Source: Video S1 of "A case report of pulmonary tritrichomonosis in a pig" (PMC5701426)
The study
The authors examined a 40-day-old domestic piglet from a farm in Shanghai that had laboured, diaphragmatic breathing. After necropsy they washed out the lung (bronchoalveolar lavage, BAL), looked at the recovered material under a microscope, and followed up with sequencing and PCR of the sample.

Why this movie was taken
It is the live record that goes with the still light-microscope picture of the BAL sample. Material from the lavage was put onto a glass slide immediately after harvest and viewed by light microscopy (the still picture is given as 20 magnification). The image is greyscale; no stain, fluorescent marker or treatment is described. Leukocytes, including granulocytes, are among the cells in the sample. There is one panel, in the upper left of the frame; the rest of the frame is black. The movie has 30 frames; the frame interval is not stated, and no clock or scale bar is visible in the frames supplied.

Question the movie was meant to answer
What is present in the lung lavage of this animal, what shape does it have, and does anything in the field move or change over time?

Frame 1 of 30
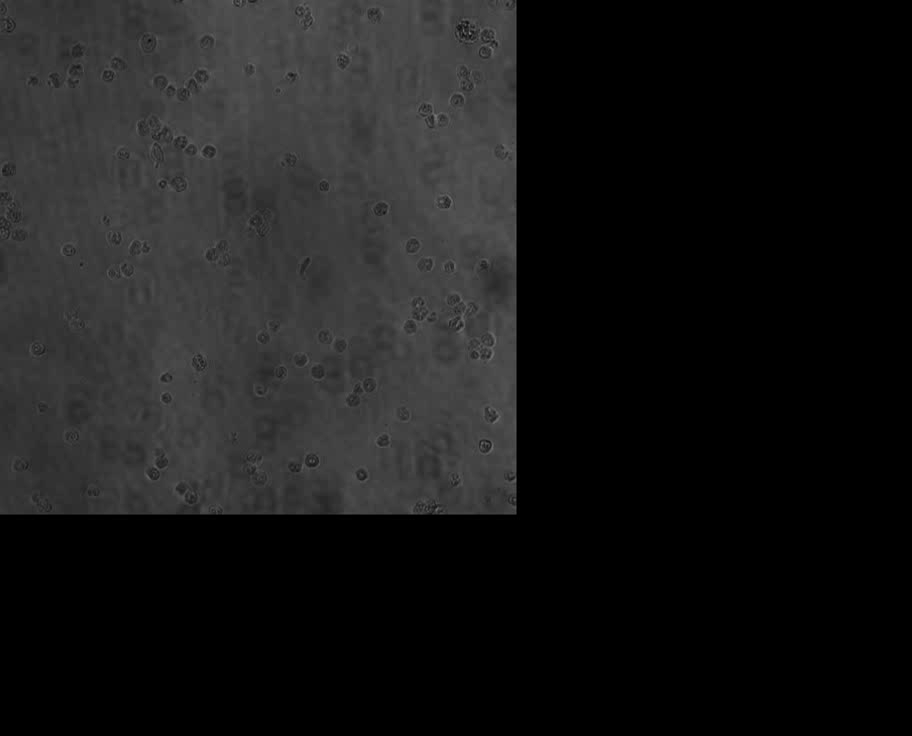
The lavage has sampled the cells lying free in this piglet's airways and alveoli. In a healthy lung, alveolar macrophages dominate that population, clearing particles and microbes from the thin fluid film over the gas-exchange surface. During infection or injury, they and the epithelium release chemokines that draw neutrophils and other leukocytes out of the blood, and the exudate can hinder gas exchange, which would fit the laboured breathing.

Here most cells are rounded, with granular or lobed-looking interiors, lying singly or in small clumps and chains. They are probably leukocytes, many of them granulocytes, though unstained contrast cannot give a differential count. The larger, densely granular body near the upper edge could be a laden macrophage or a cell aggregate.

A few bodies break the pattern: a spindle-shaped cell with internal contours and a short tail at one end, beside a leukocyte chain; a slender dark rod-like body nearer the centre, about one and a half leukocyte diameters long; and, left of it, a faintly ridged body pressed against a rounded cell. They could be parasites, detached epithelial cells, deformed host cells or debris; shape alone does not decide. The sample is fresh, so the following frames can test for self-propulsion or shape change, as distinct from passive drift. A single frame shows neither.

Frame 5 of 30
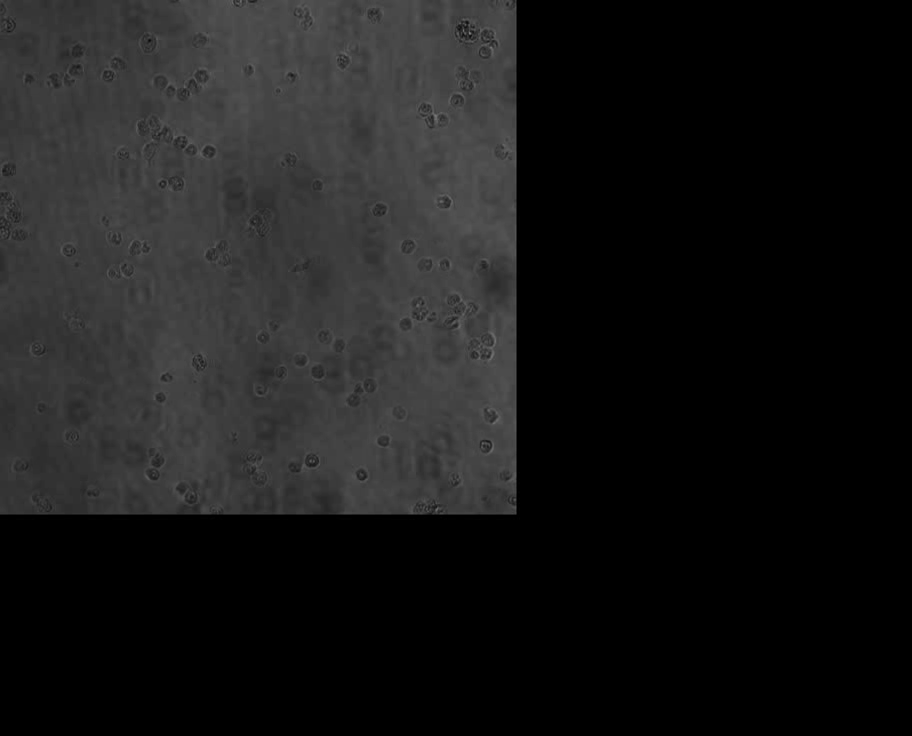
One body in the lavage now behaves differently from the leukocytes: the slender rod near the centre turns from oblique to nearly horizontal within a frame, then looks bent or split into two lobes, and ends faint and irregular in nearly the same place. Nearby leukocytes keep their outlines. The rod is probably a motile cell, perhaps a flagellate parasite, twisting or rolling partly out of focus; a loose, flat fragment tumbling in the fluid remains possible.

Flow explains the other displacements better. Scattered single cells shift slightly in one shared direction, while most clumped cells stay put, as expected if some float free and others stick to the glass or each other. The spindle beside the leukocyte chain moves with that drift, but it also goes from narrow to broad with a tapered end, so it is rotating or changing shape. The large granular body and the ridged one stay still, giving no sign of motility.

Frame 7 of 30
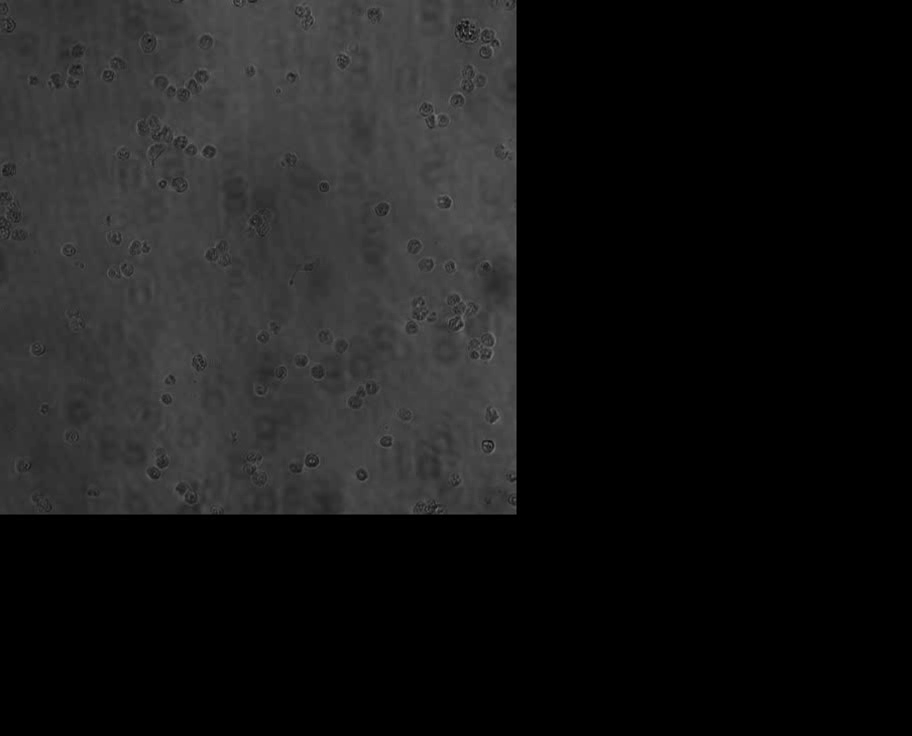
The slender body near the centre now shows more structure than a rod: a thin, curved filament runs from its elongated body to a small dark knob about one and a half leukocyte diameters from the cell's middle. The knob is already present one frame earlier at almost the same spot, with faint lines joining it to the body. The filament may therefore be an existing flagellum-like or neck-like extension coming into focus. It may also have extended quickly, or be a mucus or DNA strand holding a particle. The shape change strengthens the case for a flexible cell, perhaps a protozoan, but no clear swimming or repeated beat shows yet.

The former spindle beside the leukocyte chain now presents a broad, pear-shaped face with an internal line and a short, distinct tail. Loose leukocytes have swung back to about where they began, so the fluid is rocking rather than streaming. A flattened, tailed cell turning over in that rocking fluid would explain the new view without propulsion; active reshaping remains possible. Leukocytes stay rounded, with clumps mostly holding their places, so only these odd bodies change form strongly.

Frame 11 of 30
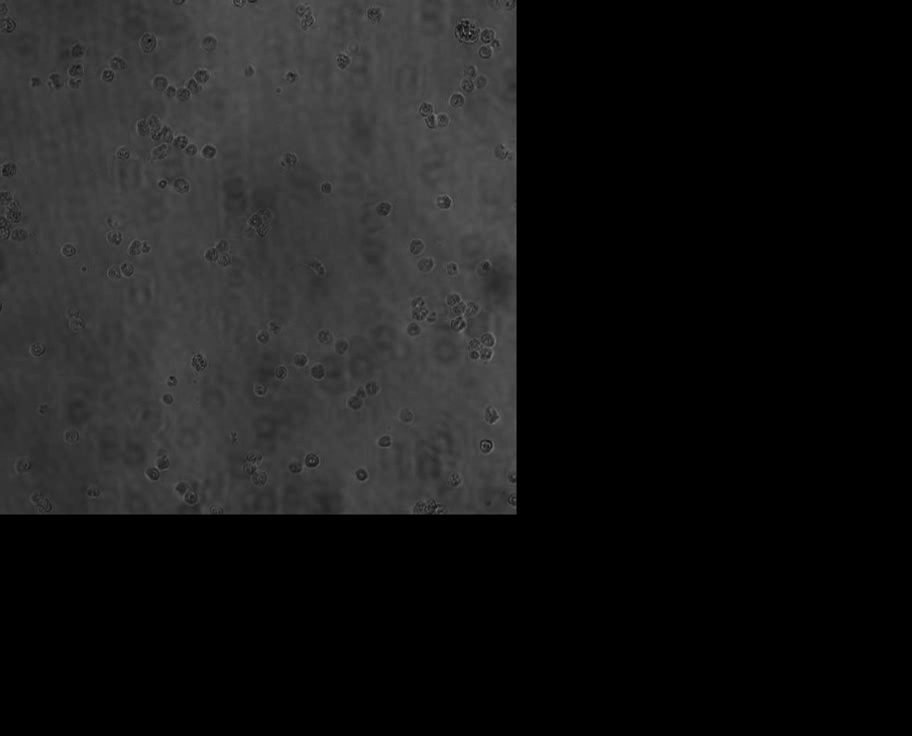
The slender central body is changing shape repeatedly, which fits a flexible cell flexing or rolling under its own power better than a stiff fragment tumbling. One frame after the knobbed filament was visible, the body turns broad and faint and the filament is lost. The body then arches, and a thin process leads from the same end to a small knob again, now level with the body instead of below it. The body ends as a comma tilted the opposite way, with fine lines along one edge and the knob fading. A knobbed process that returns at the same end and distance is more likely attached than a passing strand, and the whole cell appears to be turning clockwise. A trichomonad-like flagellate would fit, since flagella and an undulating membrane can twist the body, but neither structure is resolved and no regular beat is evident. The cell also shifts by about half a leukocyte diameter, somewhat more than the loose leukocytes.

The pear-shaped cell beside the leukocyte chain draws out into a long, tilted oval with its tail still clear, then becomes more compact with the tail faint, through retraction or rotation out of focus. Free leukocytes stay rounded and drift by no more than about a quarter of their diameter, so the weak flow alone does not readily explain such rapid reshaping.

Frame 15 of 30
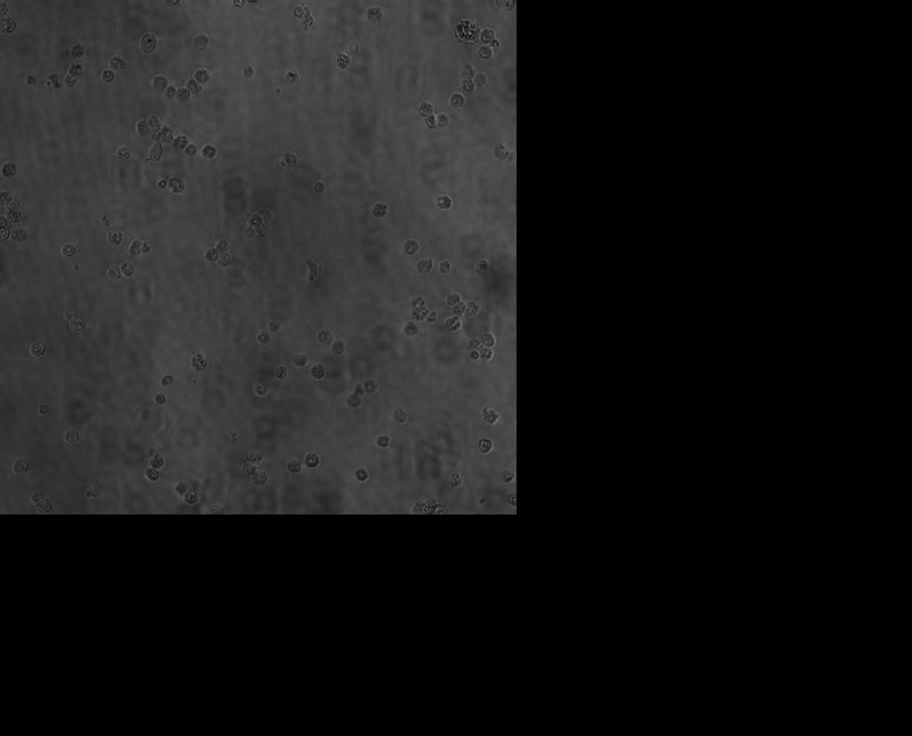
The slender central cell appears to keep turning clockwise while it changes form faster than anything around it, which strengthens the case for a flexible, probably living cell. It swings from an oblique comma to a nearly upright body within a frame or two, and the small knob then appears just beyond its upper end, at the same distance as before. The knob has thus moved round with the body from its side to its top, as an attached process should, although no filament shows this time. The body has a darker lower end, then becomes ragged, with short projections along its sides. Its small net shift roughly matches the drift of loose leukocytes, which have reversed direction again, so it turns and deforms without clear swimming. A flagellate twisting by its flagella or an undulating membrane could do this, but neither structure is resolved, and a torn epithelial cell rolling in the fluid is not excluded.

The oval cell beside the leukocyte chain turns more upright, and its short tail stands out clearly again at the lower end, now pointing obliquely. The tail faded only briefly, so it probably rolled out of focus and back.

Most leukocytes stay rounded and free ones still drift together. One angular cell near the far margin changes its jagged outline modestly, through turning or slow surface protrusion.

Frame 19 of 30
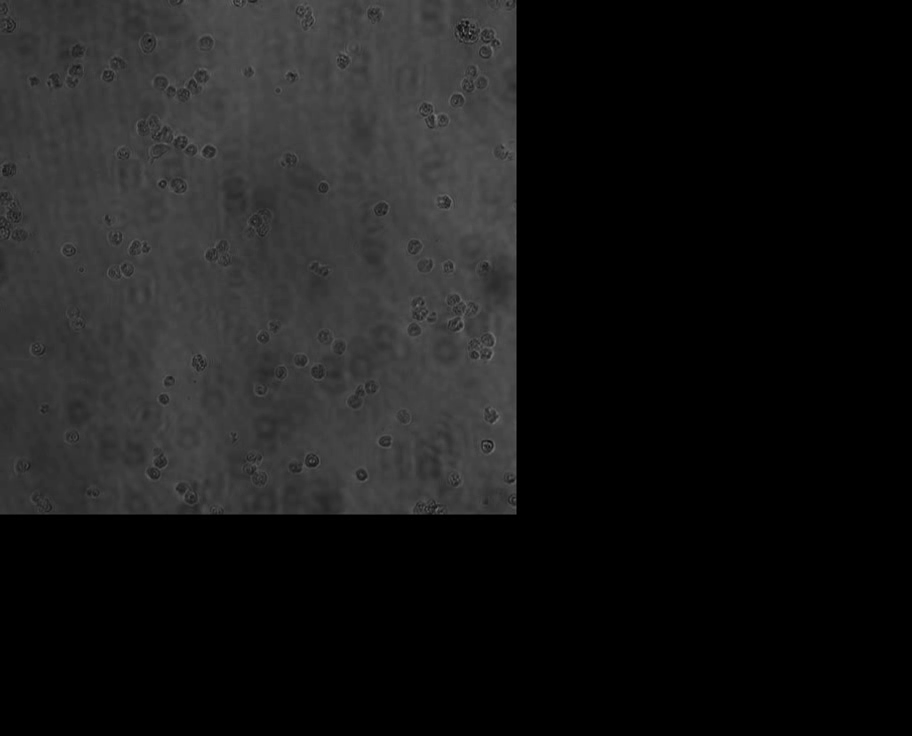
The tailed cell beside the leukocyte chain now looks more like a pear-shaped protozoan than a leukocyte. From an upright, pointed oval, it leans over and broadens into a teardrop with a thin tail trailing from its lower end throughout. Because the tail stays at that end, it is probably a lasting part of the cell. Trichomonads such as Tritrichomonas foetus are pear- or spindle-shaped, and their axostyle usually projects from the rear in this way (PMC4364588), but none is resolved here. The cell travels no farther than the drifting leukocytes, so rolling could still account for the changes.

The slender central body straightens obliquely, bends into an arc with a notched edge, turns ragged, then lies tilted the opposite way as about three joined lobes. The small knob shows again off its upper end and, a frame later, level with it on the far side, still one and a half to two leukocyte diameters from the cell's middle. Knob and body therefore continue to turn clockwise together, which fits one flexible cell with an attached process better than a loose string of fragments. It does not say whether the process is a flagellum.

Leukocyte clumps hold their places, and the jagged leukocyte near the margin again alters its outline modestly.

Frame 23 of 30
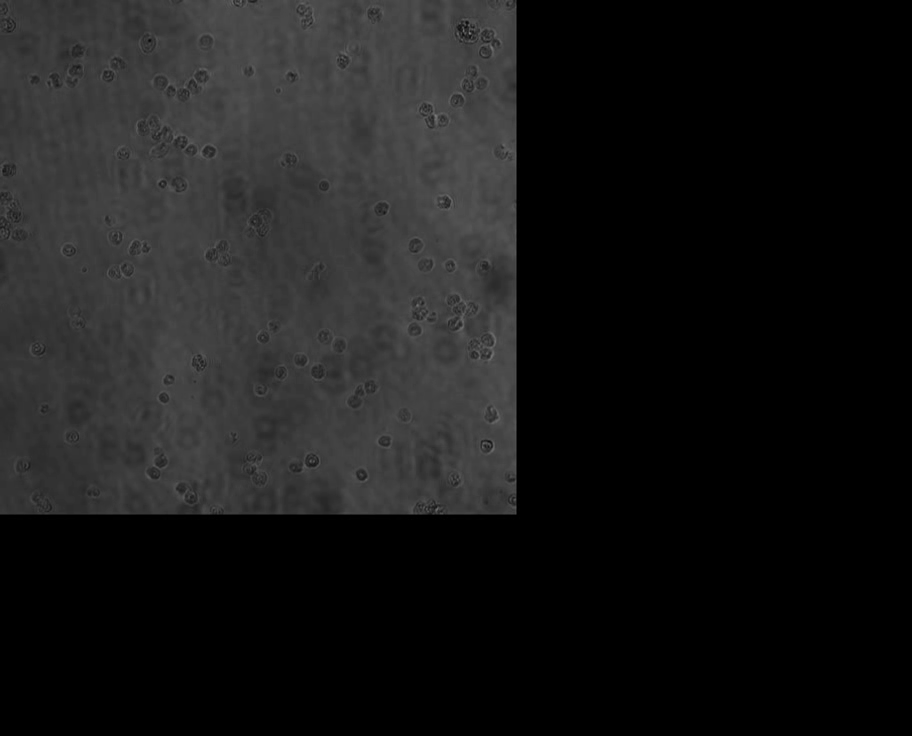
The slender central body looks like one flexible, tailed cell that goes on turning clockwise. Its lobes merge into a ragged mass, which draws out into a tapered body with a thin tail, swings nearly upright with the tail below, then tilts the other way with fine, comb-like lines along one edge. Since the knobbed filament appeared, the tail end has come round about one full turn. The lines could be flagella or a folded undulating membrane, as in a trichomonad, although video compression may exaggerate them; a detached ciliated airway cell also has a tapering base and a beating fringe, and such cells are easily mistaken for flagellates in lavage fluid (PMC3996290).

The tailed cell beside the leukocyte chain narrows to a long, tilted oval, then shortens with only a trace of its tail. This repeats the views it gave about twelve frames ago, so the cell is probably rolling through the same positions again.

Loose leukocytes now hardly shift, so the rocking flow no longer explains the turning of these two cells well, and self-driven movement becomes likelier. The jagged leukocyte near the margin becomes more peaked, but it showed almost the same outline early in the movie while the fluid swung the other way, so it probably rocks in place rather than growing a protrusion.

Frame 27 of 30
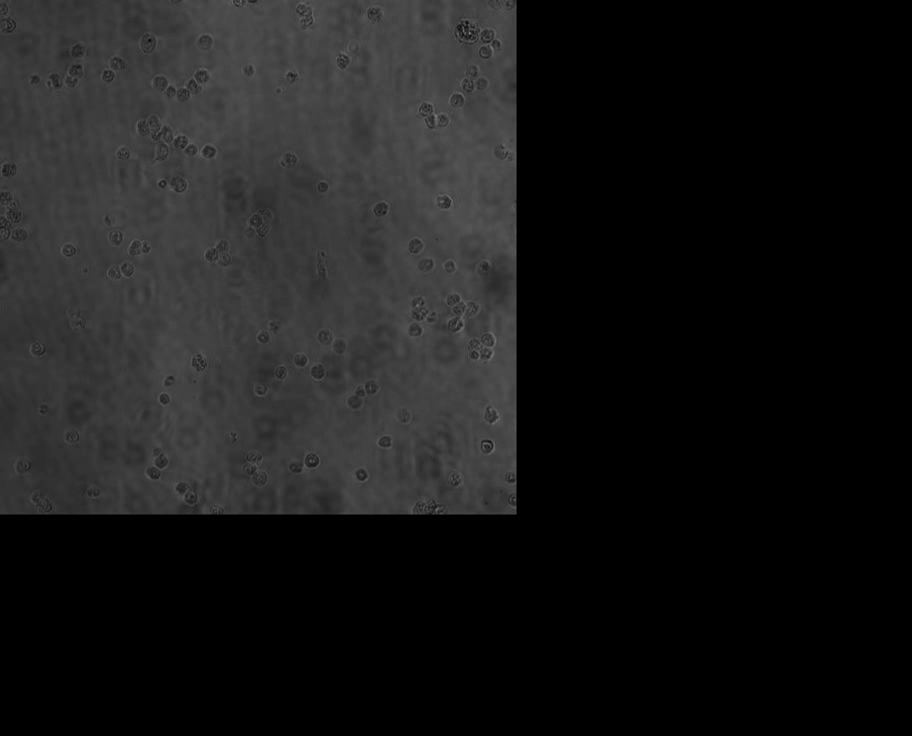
The slender central cell keeps turning clockwise, which fits active twisting better than random tumbling. It swings from oblique to nearly horizontal with a thin tail trailing from one end, tips over into an arc with a comb-like fringe on its inner edge, then stands upright, longer and ragged-sided, with a small knob at its upper end. If the turning continued through that last step, the knob lies at the tail end, as in the earlier knobbed views. Beating flagella or an undulating membrane could drive this, but so could the cilia of a detached airway cell; no beat is resolved, and it still does not swim away.

The tailed cell beside the leukocyte chain goes from a tilted oval with a faint tail to a more upright, rounded form, its tail plain again at the lower end, supporting a lasting, trichomonad-like tail.

Free leukocytes shift very little, so flow poorly explains the turning of either cell. The jagged leukocyte alters its outline only modestly.

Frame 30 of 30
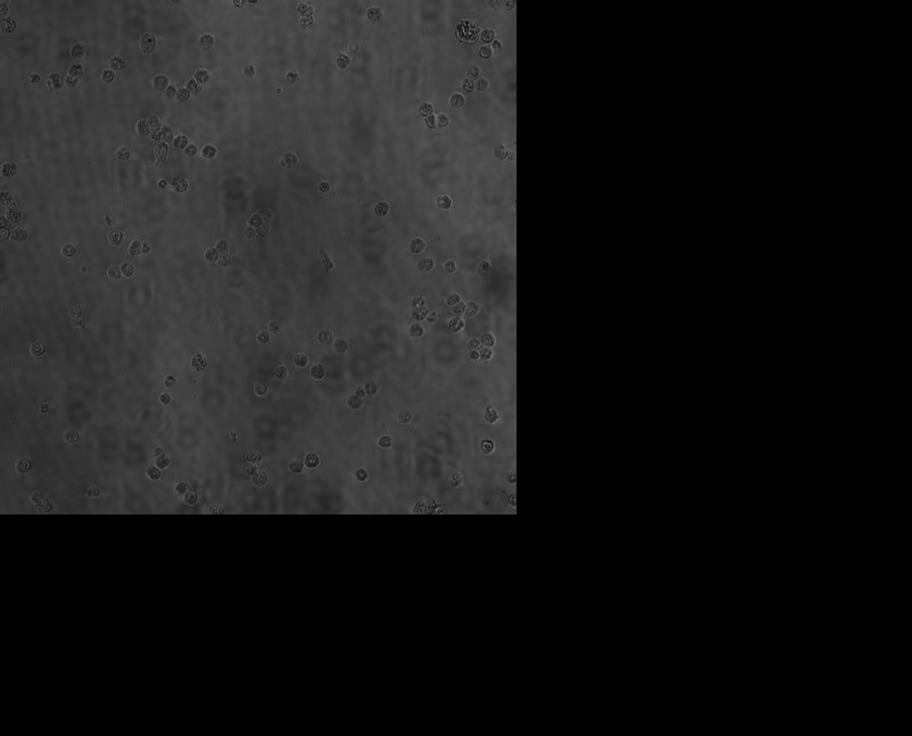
The slender central cell is still reshaping, but its clockwise turning pauses and then reverses slightly, as would happen if it were partly held or changed its stroke. It stays upright for about two frames while its ragged outline becomes waisted, with fine strands at the upper end. By the last frame it lies obliquely as a narrow, sharper body, with fine lines running along its length and a darker, blunter lower end. A flattened, flexible cell rolling about its long axis would alternate between broad and narrow views like this. In that last step it also moves by about half a leukocyte diameter while loose leukocytes stay nearly still, which is a hint of self-propulsion, though one step is not swimming. A trichomonad twisted by its undulating membrane and a ciliated airway cell turned by its cilia both remain possible.

The tailed cell beside the leukocyte chain narrows to a sharply outlined upright oval with a clear internal contour and a short, faint tail at its lower end, again consistent with rolling.

The leukocytes barely change. The lavage therefore holds mostly leukocytes plus a few unusual cells, probably flagellates, whose identity needs the sequencing and PCR.

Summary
Lavage collects the cells lying free in the airways and alveoli. Inflammation draws granulocytes and other leukocytes there from the blood, and the exudate can hinder gas exchange, which would fit this piglet's laboured breathing. Rounded leukocytes dominated throughout. Clumped cells stayed put. Many loose ones rocked with unsteady fluid, typically about a quarter of a cell diameter one way by frame 5, the other way by frame 9 and back by frame 15, and hardly moved after about frame 21.

Two unusual cells behaved differently. The slender central cell was rod-like in frame 1, trailed a knobbed filament in frame 7, looked ragged in frame 15, showed a fringe in frame 23 and was narrow in frame 30. From frame 7 to frame 27 its tail end apparently turned clockwise by more than one full turn; the turning then paused. The tailed cell beside the leukocyte chain alternated between spindle, teardrop and oval, with its tail at the same end whenever visible. Views from frames 7–12 recurred in frames 17–25, so it probably rolls.

The central cell ended about one and a half leukocyte diameters from its start, whereas nearby loose leukocytes ended close to theirs. The frame interval is unknown, so no speeds follow.

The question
The movie answers this partly. The lavage contains many rounded leukocytes, a large granular body that stays still, and at least two elongated or tailed cells that differ from them. The central cell clearly turns and changes shape, and it does so through reversals of the flow and after the flow has nearly stopped. Self-driven movement is therefore likely, though its travel is slow and uneven. The tailed cell rolls in place, also after the flow has nearly stopped, but shows no clear travel of its own.

Tail, fringe and flexing suggest a trichomonad-like flagellate. Trichomonads are pear- or spindle-shaped with a projecting axostyle, and they live in the nasal passages and gut of pigs (PMC4364588). However, flagella, undulating membrane, axostyle and beat are unresolved here, and ciliated epithelial cells are easily confused with flagellates in lavage fluid (PMC3996290). The movie cannot name a species or prove that these cells caused the disease.

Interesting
1. A small knob appears around the central cell in frames 6–7, 10–11, 13 and 17–18, always one and a half to two leukocyte diameters from its middle and progressively farther clockwise. It is probably the tip of one attached process carried round by a turning cell. I am moderately sure, since the filament is visible only at times. The cell's travel is less clear: it slipped back with the loose leukocytes between frames 12 and 16, then gained again. Faster, higher-magnification filming with inert beads, before and after fixation, would resolve the process and separate propulsion from flow.

2. A large oval cell near the upper left leukocyte clusters has a double contour and a dark central spot, and hardly changes from frame 1 to 30. It could be a macrophage, an epithelial cell or a rounded, non-motile parasite form. My confidence in any identity is low. Giemsa staining, a macrophage marker and in situ hybridisation with a parasite probe would test this.

3. The jagged leukocyte near the right margin is peaked in frames 8–9 and again in frame 23, with almost the same outline, and blunter around frames 5 and 15. These changes partly follow the rocking of the loose leukocytes, so it is probably an irregular cell tilting on the glass; active protrusion is possible but less likely. Time-lapse in still fluid at body temperature, with and without an actin inhibitor, would separate the two.

